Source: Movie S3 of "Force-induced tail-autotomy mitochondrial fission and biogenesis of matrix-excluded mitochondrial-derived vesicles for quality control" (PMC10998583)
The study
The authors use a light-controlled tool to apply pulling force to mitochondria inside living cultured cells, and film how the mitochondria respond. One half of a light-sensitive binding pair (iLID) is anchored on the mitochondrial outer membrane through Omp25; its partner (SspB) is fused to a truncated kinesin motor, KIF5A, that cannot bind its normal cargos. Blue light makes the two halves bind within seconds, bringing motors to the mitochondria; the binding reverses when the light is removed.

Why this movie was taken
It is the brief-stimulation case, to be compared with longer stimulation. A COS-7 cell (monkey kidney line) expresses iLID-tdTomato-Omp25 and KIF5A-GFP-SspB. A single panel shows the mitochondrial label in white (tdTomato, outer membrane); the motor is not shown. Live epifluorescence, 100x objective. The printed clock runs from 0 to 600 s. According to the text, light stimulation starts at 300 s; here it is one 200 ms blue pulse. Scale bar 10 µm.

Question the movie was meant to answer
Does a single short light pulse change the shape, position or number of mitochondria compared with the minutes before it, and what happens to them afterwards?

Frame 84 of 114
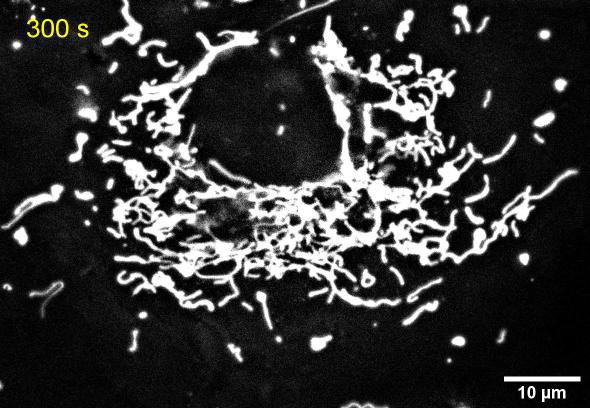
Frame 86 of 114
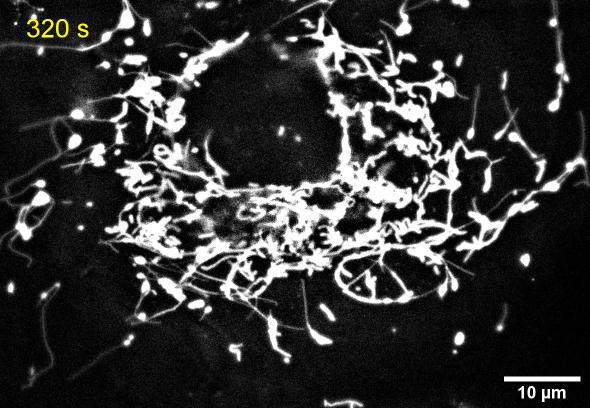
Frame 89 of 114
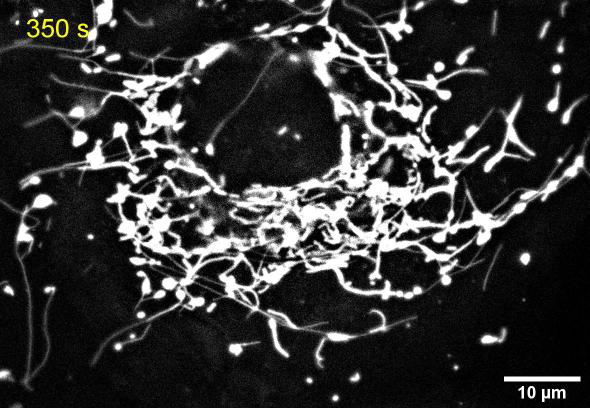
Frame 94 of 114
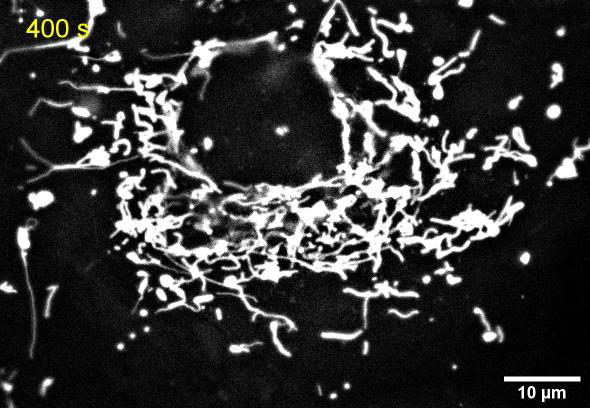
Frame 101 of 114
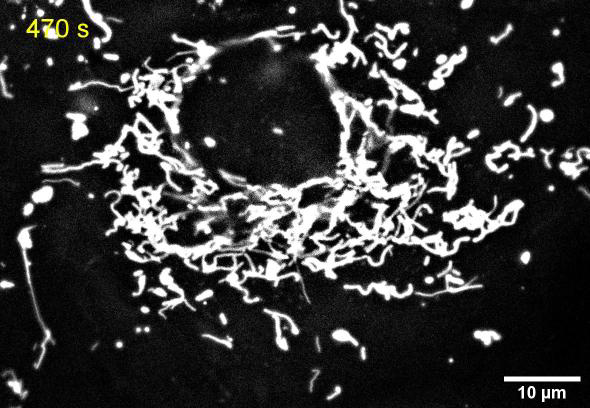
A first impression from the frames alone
Several breaks appear while threads are slackening rather than at peak stretch. Seen: total thread length peaks near 340 s, yet several lasting gaps first appear between about 360 and 390 s, and another separation at 410-420 s, as neighbouring tubules thicken or fold. Inference: simple tearing should be most likely at peak tension. Delayed breaks would fit a slower step triggered by force, such as Drp1 assembly on necks already narrowed, or constriction that finishes only when tension falls. Residual local tension, lost contacts and ordinary baseline division remain possible, and faint threads hide earlier breaks.

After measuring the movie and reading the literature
Late mitochondrial gaps do not prove slackening breaks
After one light pulse, gaps between mitochondria keep appearing while the pulled threads shorten, but only 1 of 5 named late gaps is a clear break, that thread was still straight and near full length when last seen, and other breaks occur at peak stretch.

The tests this idea needs were not possible: no DRP1 or motor signal in the movie, no varied release time, no blind scoring over many cells. What follows is one transient-pulse cell at 10 s frames.

A light pulse makes kinesin drag thin threads out of mitochondria. The first reader saw gaps appearing after total thread length had passed its maximum and suggested a slow step, or scission completed as tension falls.

The global timing is right. Thread length peaks at 340 s, more than four times its starting value, and falls back over about 80 s. Separate objects are fewest at 360 s and climb to 410 s. That climb is not a count of divisions: long threads cross and touch, so the Euler number falls from +8 to -70 and recovers as they retract.

Only 1 of 5 named events is a clear break. The hairpin is two threads that met, crossed and parted. The opposite strand is overlapping tubules. The lower tubule may have broken at 380-390 s and is the best case left for the first reader. No clear event was found at 410-420 s. The nuclear thread broke at 360-370 s. Its straightness had risen from 0.953 to 0.985, although it had shortened 4-5% in the last interval seen. It was not visibly slack, but its tension was not measured.

Nor are breaks missing at peak: threads at the upper right part at 330-340 s, and the paper marks fission at 335 s in this same cell.

In the one sustained-light movie measured, objects rose from 79 to 110 by 420 s while thread length was still rising, so fragmentation does not require shortening. Against a cleaner story, most of the later rise, 110 to 189, came while length fell about 16%, and overlap changes there too. The paper finds more tubules dividing under sustained force, not fewer.

Delay after pulling starts is already in the paper's examples: DRP1 spots at 50 and 85 s precede fission at 52 and 89 s, and others break at 62-107 s. DRP1 or MFF loss cuts the force-evoked rate. Yet light still raises fission after that loss, and some breaks come early, so tearing or residual DRP1 may contribute.

I conclude, at about 65%, that the late gaps mix uncrossing with fission that needs time but not release. The uncrossing and one late break are seen; DRP1's role at these sites is inferred. A minor release-linked subset is not excluded. Plotting break time against local length would be new, but this movie cannot do it.

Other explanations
1. Uncrossing accounts for nearly all late gaps, with few late breaks: about 15%. For: Euler recovery, hairpin, excess merges in 310-330 s (14/23/17 v 11/15/8). Against: the nuclear thread is isolated and clearly breaks.
2. Mechanical tearing dominates: about 8%. For: breaks at 330-340 s; fission still rises with light after DRP1/MFF loss. Against: strong reduction by that loss; the nuclear thread stayed at full length for at least 20 s.
3. Release-triggered or release-completed scission: about 7%. For: event 4, split excess at 370-390 s, 4-5% shortening of the nuclear thread. Against: straightness rises; S4 fragments before its length falls; fission fate about 90% sustained v about 48% transient (Fig. 3B by eye). The last argues against release being required, not against a minor release-linked subset.
4. Baseline division only: about 5%. For: individual late gaps cannot be told from baseline. Against: the paper's rate rises after the pulse in 20 cells (Fig. 3C).

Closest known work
PMC10998583 (source, opened): nearest. Same cell; example breaks tens of seconds into pulling, DRP1 puncta just before fission, DRP1/MFF dependence, and the argument that time on a maintained tubule matters. Left as new: only break times set against local thread length and release, which this one movie cannot deliver.
PMC11617631 (opened in passages): nearest opened physics paper. High tension ruptures each membrane of a double-membrane tube in turn; low tension favours hemifusion. Biomimetic and theory; no cells, DRP1 or release step.
Not opened, abstract openings only: PMC5576516 friction-driven scission, tube elongation builds tension to lysis; PMC12778047 the same mechanism generalised; PMC6286342 Drp1 constricts and severs preformed tubes; PMC7478960 KIF5B-driven mitochondrial tubulation.
The membrane-tension paper cited by the source as ref. 19 was searched for and not found.

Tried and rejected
Split/merge counts at thresholds 32, 45 and 90: at 90 faint threads drop out; at 32 overlap dominates; baseline splits mostly 4-10 per frame (up to 13) prevent a break-time histogram. The same kind of object count detects the large S4 increase (79 to 189), so it is not blind, but S4 is overlap-confounded too. Artefacts checked: frame 84 repeats the 300 s image of frame 57 with identical measures; background and sharpness stable; display saturation present, so neck intensity was not used. No iLID half-life value found, so force decay time is not claimed. S1 and the unlit half of S2 were not scored.

